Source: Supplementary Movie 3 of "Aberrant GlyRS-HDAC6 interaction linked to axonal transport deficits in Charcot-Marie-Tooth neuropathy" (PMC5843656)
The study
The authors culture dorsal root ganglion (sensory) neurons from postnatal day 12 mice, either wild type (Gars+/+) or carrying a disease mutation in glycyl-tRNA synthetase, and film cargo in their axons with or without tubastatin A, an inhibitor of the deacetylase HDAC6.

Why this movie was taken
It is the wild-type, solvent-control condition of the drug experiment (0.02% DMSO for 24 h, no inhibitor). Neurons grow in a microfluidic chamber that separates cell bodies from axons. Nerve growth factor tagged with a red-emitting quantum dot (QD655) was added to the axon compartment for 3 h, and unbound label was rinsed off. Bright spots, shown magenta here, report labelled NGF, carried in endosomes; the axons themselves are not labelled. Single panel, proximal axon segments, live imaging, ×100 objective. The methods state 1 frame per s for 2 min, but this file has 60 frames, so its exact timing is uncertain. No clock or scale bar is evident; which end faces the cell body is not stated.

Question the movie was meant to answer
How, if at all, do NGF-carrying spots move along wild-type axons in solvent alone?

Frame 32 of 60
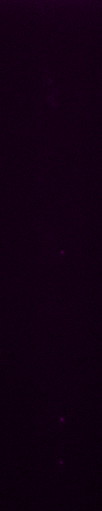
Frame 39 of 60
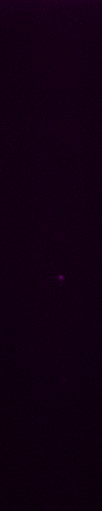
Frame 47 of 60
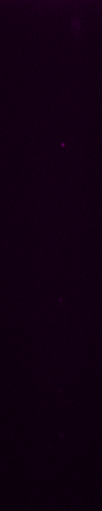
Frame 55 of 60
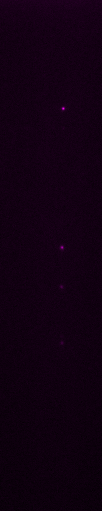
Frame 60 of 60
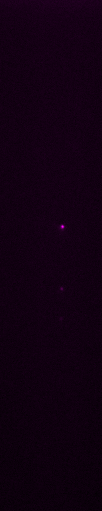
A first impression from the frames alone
Several NGF cargoes slow in the same mid-segment stretch, which suggests a place-dependent barrier. Seen: the dim cargo creeps through this stretch from about frame 21. The second leader shortens its steps here in frames 38-41. The second bright cargo stays almost fixed here in frames 53-58. The third bursts up to its near edge and creeps in frames 53-55. The rear cargo also slows on approach by frames 56-59. The first bright endosome crossed in frames 8-11 with only a mildly short step, so any barrier is partial or time-varying. The notes read pauses as set cargo by cargo, but a fixed local feature met at different times would also give staggered, seemingly independent slowing. Known: branch points, mitochondria, microtubule ends and narrow axon calibre can impede cargo. Inference: one may lie here. Pauses are common, so chance overlap is a serious alternative.

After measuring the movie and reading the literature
Nerve cargoes pause mid-axon, not at one spot
In one normal mouse nerve fibre, three of the five growth-factor packages that entered a middle stretch lingered there, but each stopped at a different point and two passed at their usual pace, so chance pausing has not been ruled out and a fixed obstacle is not shown.

A place-dependent barrier is not established. The test it needs, more clustering of slow movement here than anywhere else could give by chance, did not pass, and the labelling needed to see an obstacle is absent from the movie.

NGF endosomes run up this wild-type axon, towards the cell body if the paper's kymograph layout is read correctly. Three of five that entered the middle stretch lingered. A dim one holds at y 270-265 from frame 21 to 29, a second bright one at 248-245 in frames 52-58, and a third at 289-286 in frames 53-55. They stay 2.0, 2.0 and 1.7 times their own average. The other two pass at 0.8 and 1.0 times theirs, including the "second leader" that the first reader counted as slowed. The rear cargo slows outside the stretch.

The evidence for a place effect should be stated. Shuffling each track's steps gives a local p of 0.013-0.033 on four tracks, and 0.008-0.011 when the third cargo, omitted from my first test, is added. But the stretch was chosen after the movie was seen. Allowing for any stretch, p is 0.20-0.55 on four tracks and 0.10-0.29 on five. Another stretch scores higher, on only two tracks.

A point obstacle should also stop cargoes at one point. The holds are spread over about 40 px, roughly 7 um, against 1-2 px of jitter, and separate stops coincide no more than jittered ones (p=0.42; p=0.59 after merging). The third cargo runs straight over the place where the dim one sat. Power is the limit: a barrier stopping every cargo would usually be found (83%), one stopping half would mostly be missed (20%). A leaky or extended hindrance stays at about 30%.

Of the five other movies, only Movie 4 suggests recurring stop positions, weaker after merging fragments. Movies 1, 2 and 5 show none, and Movie 6 has too few stops. These are different fields.

The biology is ordinary. NGF in these neurons is known to stop and go, microtubule ends stop about a quarter of retrograde vesicles in worms, and NGF pauses have been attributed to local structures (cited). The paper plots what appears to be this kymograph in Fig. 4b and measures pause duration, but the passages read do not analyse position. Supplementary Fig. 5 shows fibres sharing grooves, so a single axon is assumed, not shown.

Seen: lingering by 3 of 5. Untested: the cause.

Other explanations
1. Extended or leaky hindrance (microtubule ends, mitochondrion, narrow or actin-rich stretch), about 30%.
FOR: 3 of 5 linger; x1.40, local p=0.008-0.011. Leaky sites are documented: retrograde pause probability 0.24 per microtubule end in C. elegans (PMC7873188). Movie 4 suggests positions can recur.
AGAINST: no shared stopping point; scan-corrected p=0.10-0.55; another stretch (y about 99-151) scores higher, x2.16 and x1.47, scan p=0.005, but with two tracks and post hoc. Axon, mitochondria and microtubules are unlabelled, so no mechanism was tested.

2. Cargo-cargo interference, about 5%.
FOR: E closes from 267 to 254 on C held at 245; then one spot leaves (240, 226) with nothing left behind. Summed signal 3785 and 4958 vs 3410 for the pair.
AGAINST: one event, two frames; blinking is large (C alone 231-2794); E's own stop was 40 px behind C.

3. Artefact or misassigned tracks, about 5%.
FOR: D is gappy; several axons can share a groove (Supp. Fig. 5 DIC), so the spots may not all be in one axon, though all lie within about x 60-64.
AGAINST: distinct frames; other cargoes move at full pace while C or D is held.

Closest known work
Nearest: PMC7873188 (opened, passages): vesicles in C. elegans axons pause at microtubule ends, retrograde pause probability 0.24 per end. Same: leaky, repeated pause sites. Differs: organism, cargo, identified sites, hundreds of events.
- PMC9008462 (opened, passages): QD-BDNF in DRG axons, runs with pauses, a few paired movers; cites Chowdary 2012 for NGF pauses attributed to local structures (not opened). Same cell type and method; shared pause points not tested in the passages read.
- PMC4735336 (opened, passages): NGF in DRG axons, stop-and-go, about 55% of time moving.
- PMC6823667 (opened, review, passages): stationary cargo, actin-rich regions and microtubule ends stall cargo.
- PMC10645962 (opened, passages): blocked roads, jams and tandem cargo, not in these axons.
Left as new: nothing established; only an unconfirmed possibility for this cargo and axon.

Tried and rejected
- Frame repeats: none.
- Single point barrier: unequal stop positions.
- Whole-field stop in time: others move while C is held, e.g. G 30 px in frame 53.
- Step-permutation and jitter nulls; dropping D and/or C; truncating D after frame 46.
- Adding E, with three versions of the frame 59-60 identity: strengthens the local effect, scan p still 0.10-0.42.
- Power with implanted barriers.
- Stretch y 99-151: higher score, but two tracks and post hoc.
- All five other movies tested for stop clustering.
- A check returned nothing; its tests were rerun as checks.
- Cannot be run here: mitochondria, microtubule ends or axon outline; a second recording of this axon.

